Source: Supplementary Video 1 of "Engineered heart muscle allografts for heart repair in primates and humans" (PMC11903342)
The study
The authors build engineered heart muscle (EHM) from cardiomyocytes and fibroblast-like stromal cells, both derived from rhesus macaque induced pluripotent stem cells, and test patches of it as grafts sutured onto the outer surface of the heart in macaques, with a related human product for patients.

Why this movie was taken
It is part of the basic description of the rhesus EHM before implantation. Cells were mixed into a bovine collagen type I hydrogel, cast in custom-made moulds and cultured for 28 days; the patch format (8 ml reconstitution volume, 40 million cells per patch) is the one made for implantation. The movie is a single ordinary colour camera view of one rhesus EHM suspended in Ringer solution in a dish. There is no fluorescent marker, and no stimulation is mentioned. Frame interval, duration and scale are not stated. The paper does not say what the regularly spaced dark dots are.

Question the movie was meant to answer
How does the engineered tissue behave when suspended in solution, and is there any movement or change of shape over time?

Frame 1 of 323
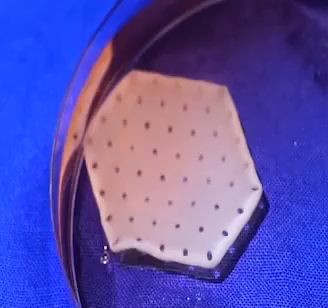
This engineered heart muscle is a living sheet of macaque iPSC-derived cardiomyocytes and fibroblast-like stromal cells in collagen I. In such tissues generally, stromal cells pull on and remodel the collagen, compacting the loose gel into a coherent sheet, while cardiomyocytes align, couple through gap junctions and assemble sarcomeres. An action potential then lets calcium in, triggers further release from the sarcoplasmic reticulum and shortens the sarcomeres. iPSC-derived cardiomyocytes are usually immature enough to fire on their own, so a well-coupled patch can beat without a pacemaker. Suspended in Ringer solution, which supplies the ions for excitation, and with no stimulation mentioned, the patch can show whether its cells contract spontaneously and together.

At this moment the tissue holds itself as one opaque, continuous hexagonal sheet, evidence that cells and matrix have consolidated. Its rim looks thicker and curls slightly along one side, probably from residual stromal tension released once the mould no longer holds it. The regular dots are probably perforations left by mould posts, since paler spots appear in the patch's shadow; they would also shorten diffusion distances. One frame cannot tell relaxation from contraction; the spacing of dots and the edges will serve as strain markers.

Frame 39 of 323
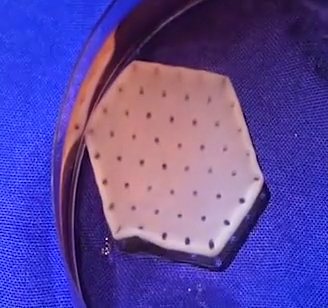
The patch flexes throughout its plane, probably a spontaneous contraction of its cardiomyocytes that does not happen everywhere at once. Beside one corner the rim is folded most tightly at frame 4, opens between about 6 and 14, then refolds gradually to its next tightest fold near 37, so frames 1 and 39 catch nearly the same posture. As it opens, the rim's dots spread away from the next row inward, while the gap behind that row foreshortens by about 7 per cent.

The rest of the sheet takes its turn. Neighbouring dots draw together by roughly 8 to 9 per cent along the edge beside the dish wall near frame 10, along the edge opposite the curl near 18, toward the far corner near 24 and down the remaining side near 33. The strain is weakest in the centre. A contraction handed from cell to cell around the sheet would do this, although rocking of the sheet in the fluid probably adds to it. The rim also tips out of plane, so which of its postures is contracted remains open. The patch's overall shift largely follows the dish and camera.

The curl, which I put down to residual stromal tension, is at least partly dynamic.

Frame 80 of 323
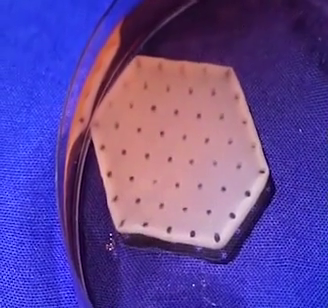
The patch's cardiomyocytes are most likely beating rhythmically, but region after region rather than all together. The free rim opens between frames 39 and 46, starts to refold by about 52, is well folded by 66 and tightest at 69 to 70, then opens again between about 71 and 79. With the earlier opening, that makes about 33 frames per cycle, though the frame rate is not stated. The regularity favours spontaneous beating over random rocking by the fluid, although a regular external disturbance cannot be fully excluded.

Shortening again travels around the sheet. The edge beside the dish wall is most compact near frame 41, the opposite edge near 50, the far corner near 55 and the remaining side near 65, just before the rim reaches its tightest fold. The wall-side edge repeats its shortening near 75 to 77. The order matches the first cycle, as expected if excitation spreads through coupled cells along a fixed path.

The rim opens in about 6 frames but takes about 15 to refold. Quick contraction and slow relaxation would give that asymmetry, but the rim is also tugged by neighbouring tissue that shortens at other times, so its own active phase is not settled.

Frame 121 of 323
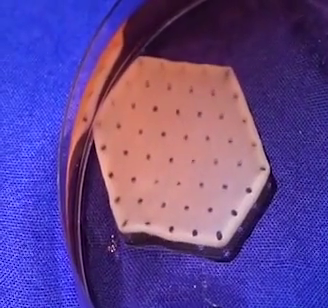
The engineered muscle completes another cycle in which shortening passes around the sheet, so its cardiomyocytes probably remain electrically coupled and follow a steady rhythm. The rim is still largely open at frame 87, although the arch has begun to return, and it folds through 94 to its tightest at 102 to 103. It is half open at 107, nearly flat by 110 to 114 and refolding at 121. This opening comes about 32 frames after the last.

The edge opposite the curl is most compact near frame 84, the far corner near 89 and the remaining side near 101. The curled corner follows at 102 to 103, then the wall-side edge at 105 to 107 and the opposite edge again near 117. Dots draw together by about 8 to 9 per cent in each place. The rim's fold is therefore one stop on a circuit, not an isolated hinge.

Opening takes about 6 frames and refolding about 15. Because the corner's tissue is most compact when the rim is curled, in step with the regions before and after it, the curl may itself be contraction; but tilting of the rim also foreshortens it, so the movie does not settle which phase is active.

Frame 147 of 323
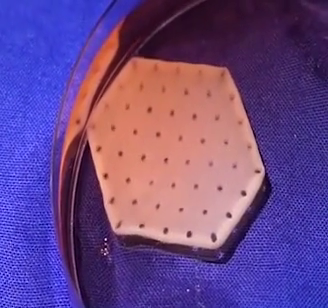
The engineered muscle goes through a fourth visible opening at nearly the same interval, so regular activation of its coupled cardiomyocytes remains the best explanation. The rim, already refolding at frame 121, tightens gradually to 135, opens between about 137 and 143 and is flat at 147. This comes about 33 frames after the last.

The hole nearest the corner along the rim narrows to a slit at the tightest fold and rounds out again as the rim flattens. The rim therefore tilts out of plane, so much of the change there is bending.

Inside the sheet the spacing itself changes. The far corner is most compact near frame 122, the far side near 131, the curled corner at 135 and the wall-side edge near 140, by about 5 to 10 per cent. Shortening that moves on in this order fits calcium-triggered contraction spreading from cell to cell, each region relaxing as the next begins. The wall-side edge is at its shortest while the rim opens, so the rim may be released by its own relaxation or pulled straight by that neighbour; without a calcium or force signal these cannot be separated.

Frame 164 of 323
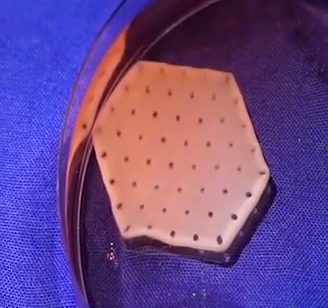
The engineered muscle refolds its rim while shortening passes along the edges farther away, so the sheet is never wholly contracted or wholly relaxed. The corner is flat until about frame 148 to 150 and folds steadily to 164, in step with the previous cycle. The rim row draws about 13 per cent closer to its neighbour, and the hole beside the corner shrinks as the rim tips up.

Meanwhile dots along the edge opposite the curl are closest near frame 149 to 150, those toward the far corner near 154, about 7 per cent closer than when extended and nearly recovered by 164, and those on the far side near 164. Farther along the same edge as the curl, rim spacing widens by about 4 per cent.

Each region that re-lengthens is probably pumping calcium back into the sarcoplasmic reticulum and out of the cell while the next is still shortening. The rim may be folding because its own tension fades, or because contraction on the far side and at the corner draws it up; the order of shortening does not choose between them. The fold's largest amplitude at this corner probably reflects thinner, softer or less evenly built tissue.

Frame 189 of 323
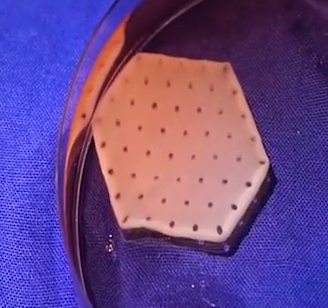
The engineered muscle makes its sixth opening on schedule, again as one stage of a shortening that moves around the sheet. The rim is most tightly folded at frame 167 to 168, about a third open at 172 and flat between about 177 and 181, then refolds gradually and is partly folded at 189. The opening falls about 33 frames after the last. Steady activation of coupled cardiomyocytes remains the best explanation, although a regular external disturbance still cannot be fully excluded.

The wall-side edge is most compact near 173, the edge opposite the curl near 183 and the far corner near 188, with neighbouring dots about 6 to 9 per cent closer. The delay between corner and opposite edge is nearly half a cycle, far too long for near-simultaneous firing at this beat rate. A slowly conducted wave would produce such a delay.

As the rim row spreads from its neighbour, the gap just inside shortens by about 5 per cent and is still short at 189. The rim opens in about 7 frames and refolds in about 16. That difference alone cannot show that the open posture is the contracted one, since neighbouring regions shorten at other moments and pull on it.

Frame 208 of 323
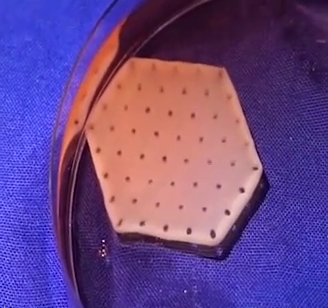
The engineered muscle finishes folding its rim and opens it again on schedule, while the far side and then the wall-side edge shorten in turn. The rim tightens through 192 and 195 to its extreme at about 201, is roughly half open at 205 to 206 and nearly flat by 208. Folding lasts some 20 frames in all from the last flat posture, whereas most of the opening takes about 6. The opening comes about 33 frames after the last, so the rhythm is steady.

The bend centres beside the corner rather than at its tip. The edge arches up at the second hole, which closes on the next row by about 13 per cent from frame 189 and then recovers, while the corner hole shifts by about 5 per cent and narrows.

The far corner re-lengthens from its shortest state at about 188, the far side is most compact near 197, and the wall-side edge near 205 to 207. The quick opening alone resembles a muscle's active stroke, as if shortening pulled a slack rim taut. Against that, the corner's own tissue is most compact at the tightest curl, between its neighbours' turns. No calcium or force signal decides between these readings.

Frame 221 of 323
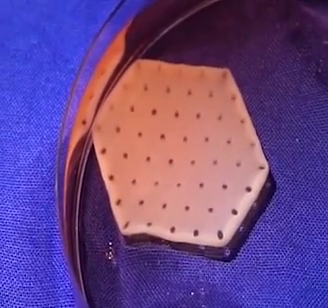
The engineered muscle leaves its brief flat-rim phase as shortening moves on to the edge opposite and the far corner. The rim is still straightening at frame 208 and is flattest at about 212 to 213. A shallow arch at the second hole then deepens steadily through 221. This turn comes about 33 frames after the previous flattest posture, near 180, so the tissue's rhythm still looks steady.

The second hole flattens markedly while its distance from the next row shrinks by only about 5 per cent, so the rim is tipping out of plane and remains short of its tightest fold. Because the arch re-forms at the same hole, a fixed local difference in thickness or stiffness probably sets where the tissue buckles.

The opposite edge is most compact near 215 and the far corner near 221, where dots stand about 6 per cent closer than when extended. Cells there are probably at the peak of cross-bridge force while those near the rim are between turns. The slow return of the arch could reflect fading tension, matrix recoil, drag from the fluid or the pull of these contracting regions.

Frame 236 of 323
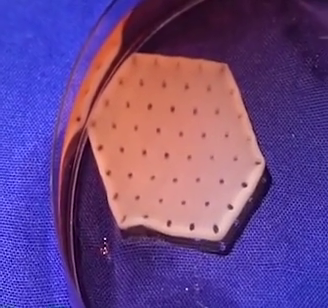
The engineered muscle brings its rim to the tightest curl as shortening comes round the far side to that corner, and by the last frame the next opening is barely starting. The arch at the second hole deepens through 229 and 231 to its extreme at about 234. That hole ends up about 13 per cent closer to the next row than at 221, while the gap just inside lengthens by about 5 per cent and the corner hole shifts by about 4.

The far corner has re-lengthened from its shortest state at about 221, the far side is most compact near 231, the curled corner at 234, and the wall-side edge is already drawing together at 236. The curl thus falls in line with a contraction passing from region to region, which makes it unsafe to treat it simply as the resting posture.

Folding lasts about 21 frames from the flattest posture at 213, or about 15 for most of the change. This slow curling could combine fading tension and matrix recoil early with active shortening late; fluid drag could also slow it. The tightest curl comes 33 frames after the last, as a steady rhythm would predict.

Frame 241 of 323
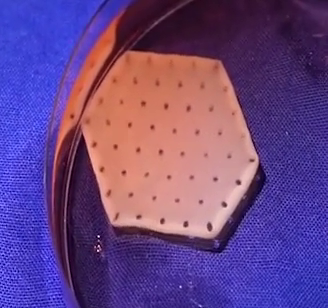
The engineered muscle opens its curled rim again, most likely as the next stage of a contraction passing through its coupled cardiomyocytes. The arch at the second hole lowers steadily from about 236 through 241, with similar steps from frame to frame. That hole ends about 13 per cent farther from the next row and rounds out from its flattened shape. The opening is half complete near 239, about 33 frames after the last, so the rhythm still holds.

This is much quicker than the preceding fold, whose main part took about 15 frames. The edge beside the dish wall is at its shortest near frame 238 and has begun to lengthen by 241, while dots along the edge opposite the curl are now drawing together. The rim therefore straightens just as shortening leaves the corner and passes up the wall side. Relaxation of the corner, or the tug of the neighbouring edge as its sarcomeres shorten, could each straighten it.

A faint arch and the slit-like corner hole remain at 241, so the rim is not yet fully flat.

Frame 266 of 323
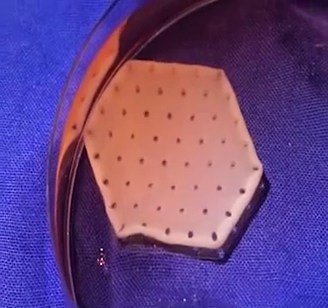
The engineered muscle completes the opening of its rim and then refolds it, while shortening travels along the edges away from that corner. The rim is still straightening at 241 and is flattest at about 245 to 250, where the second hole lies a few per cent farther from the next row. The arch is visible again at that hole by about 253 and deepens to 266, leaving the hole about 12 per cent closer to the next row than at 241, while the corner hole moves less.

The edge opposite the curl is most compact near frame 248, the far corner near 254 and the far side near 260, with neighbouring dots about 7 to 8 per cent closer than when extended. The rim is almost at its tightest by 266, as that circuit returns to its corner. So while the rim is flat, distant cardiomyocytes are probably in the middle of their contraction.

The rim's slow return, over about 13 to 15 frames for most of the change, could reflect force fading as calcium is cleared, matrix recoil or drag, with some pull from the regions still shortening. The same place on the rim buckles again, probably because it is locally weaker.

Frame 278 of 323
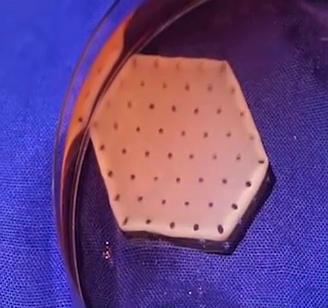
The engineered muscle makes its ninth visible opening, most likely another pass of contraction through its coupled cardiomyocytes. The arch at the second hole is tightest at about 267, has begun to ease by 270, drops through 272 and 274 and has nearly settled by 276 to 278, leaving that hole about 17 per cent farther from the next row. Most of the change takes about 6 frames, and it comes about 33 frames after the last, so the rhythm remains steady.

The wall-side edge is at its most compact near frame 270 and re-lengthens by 278, while dots along the edge opposite the curl draw about 5 per cent closer. The rim therefore opens as shortening moves from its corner up the wall side to the opposite edge. The opening is still much quicker than the refolding. Active shortening of neighbouring tissue could pull the slack rim taut this fast, but so could release as the corner itself relaxes.

The corner hole moves out less and stays slit-like, and the gap just inside shortens by a few per cent. The rim straightens around the same hinge as before, within a sheet that is changing shape all round.

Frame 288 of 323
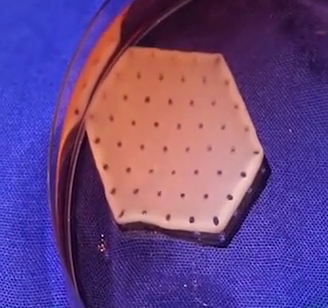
The engineered muscle leaves its flat-rim posture while contraction passes along the edge opposite and reaches the far corner. The rim is flattest near frame 280. The second hole starts to flatten around 281 to 283 and is a thin crescent by 288, under a deepening arch. This is about 33 frames after the last fold began, so the rhythm continues.

The second hole moves about 7 per cent closer to the next row and the corner hole about 4, while the third hole keeps its distance and the gap just inside shortens slightly. The outermost edge tips out of plane first, before the strip behind it changes much. A free edge should buckle first when the tension holding it taut fades, which fits recoil by collagen and stromal tension, but active bending is not ruled out.

Elsewhere, dots along the opposite edge are closest near 281 and those toward the far corner near 285, about 6 to 8 per cent closer than when extended. These cells are probably near peak shortening while the rim region is between its own turns, so the sheet as a whole has no common resting moment.

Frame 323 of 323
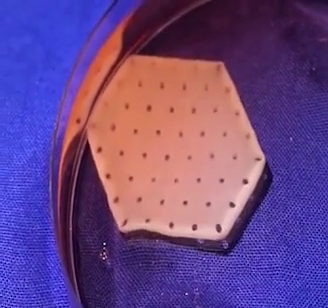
The engineered muscle completes one more circuit and begins another, so its cardiomyocytes are most likely still driven by a steady, self-sustained rhythm. The arch at the second hole deepens through frame 294 and is tightest at 299 to 300. The rim is half open at 305 and flat at about 309 to 311. It is refolding by 317 and at 323 is close to its posture at 288.

This is the tenth visible opening, again about 33 frames after the last, with no obvious slowing or fading. Such constancy fits well-coupled cells whose calcium release and reuptake recover fully between beats, although a regular external disturbance is not formally excluded.

The far side is most compact near 296, the curled corner at 299 to 300, the wall-side edge near 304, the opposite edge near 315 and the far corner near 318, the same order as before. A wave that keeps circulating would return to each region at a fixed interval without needing a separate pacemaker; a pacemaker feeding a slow, one-way path is also possible. The movie therefore supports rhythmic, unstimulated contraction that is out of step across the patch, but not its force, its rate per minute or, conclusively, which rim posture is contracted.

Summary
The engineered heart muscle behaves as a beating sheet whose regions shorten one after another, not together. Its free rim flexes every 33 frames or so, most likely because cardiomyocytes fire and contract as excitation reaches them. In such tissue generally, calcium entry triggers sarcoplasmic reticulum release and sarcomere shortening; calcium removal then lets collagen and stromal tension restore the shape. Ten rim openings are visible, at about frames 6–14, 39–46, 71–79, 104–110, 137–143, 170–177, 203–209, 236–243, 269–275 and 301–309. Each time the arched rim beside one corner straightens, is flat briefly, then curls again. Most of an opening takes about 6 frames, most of a refolding about 15. Between openings, neighbouring holes elsewhere draw together by about 6–10 per cent and recover: first along the edge beside the dish wall, then the edge opposite the curl, the far corner and the remaining side, as at frames 238, 248, 254 and 260. The shortening thus travels once around the sheet per cycle and is weakest in the centre. Part of this pattern is probably the sheet rocking in the fluid, but local deformation remains when a rigid tilt is allowed for.

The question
The suspended tissue stays one coherent hexagonal sheet and moves rhythmically, changing shape reversibly all over, most visibly at one corner. Frames 1 and 266 show the arched rim, 147 and 213 the flat one, and 203–209 and 269–275 the opening strokes. The rhythm shows no obvious slowing or fading through 323. What drives it is answered only partly. Regularity, a fixed order of regions and dish highlights that keep their spacing favour spontaneous contraction, but a regular external disturbance is not formally excluded. Which rim posture is contracted remains open: the quick opening suggests the flat one, whereas the corner's tissue is most compact, in sequence with its neighbours, when curled. Beat rate per minute and force cannot be determined. Overall drift follows the dish and camera.

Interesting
Shortening circulates around the patch, in the same order in every cycle. A re-entrant wave could explain this; in tissue rings of human iPSC-derived cardiomyocytes, such waves arise spontaneously and keep circulating without stimulation (PMC7070090). A pacemaker feeding a slow, one-way path is an alternative. I am confident of the sequence of shortening, but the electrical cause is a guess, because no excitation is imaged. Optical voltage or calcium mapping would show whether a wave turns around the weakly moving centre. If it does, a single well-timed stimulus or brief rapid pacing should stop or reset the circulation, whereas lowering the pacemaker current with ivabradine should mainly slow a pacemaker-driven beat.

The rim bends repeatedly at the same hole and far more than the rest. A local difference in thickness, stiffness or cell alignment could set this hinge. I am confident of the location, not the cause. Sectioning, stiffness mapping and sarcomere staining could test it, as could watching the patch after turning it over.

The rim opens faster than it refolds. It may be pulled taut by the neighbouring edge, which is shortest as the opening proceeds, or released as its own tissue relaxes. High-speed imaging with a calcium dye would identify the active phase; blocking myosin should abolish the movement while sparing calcium transients.

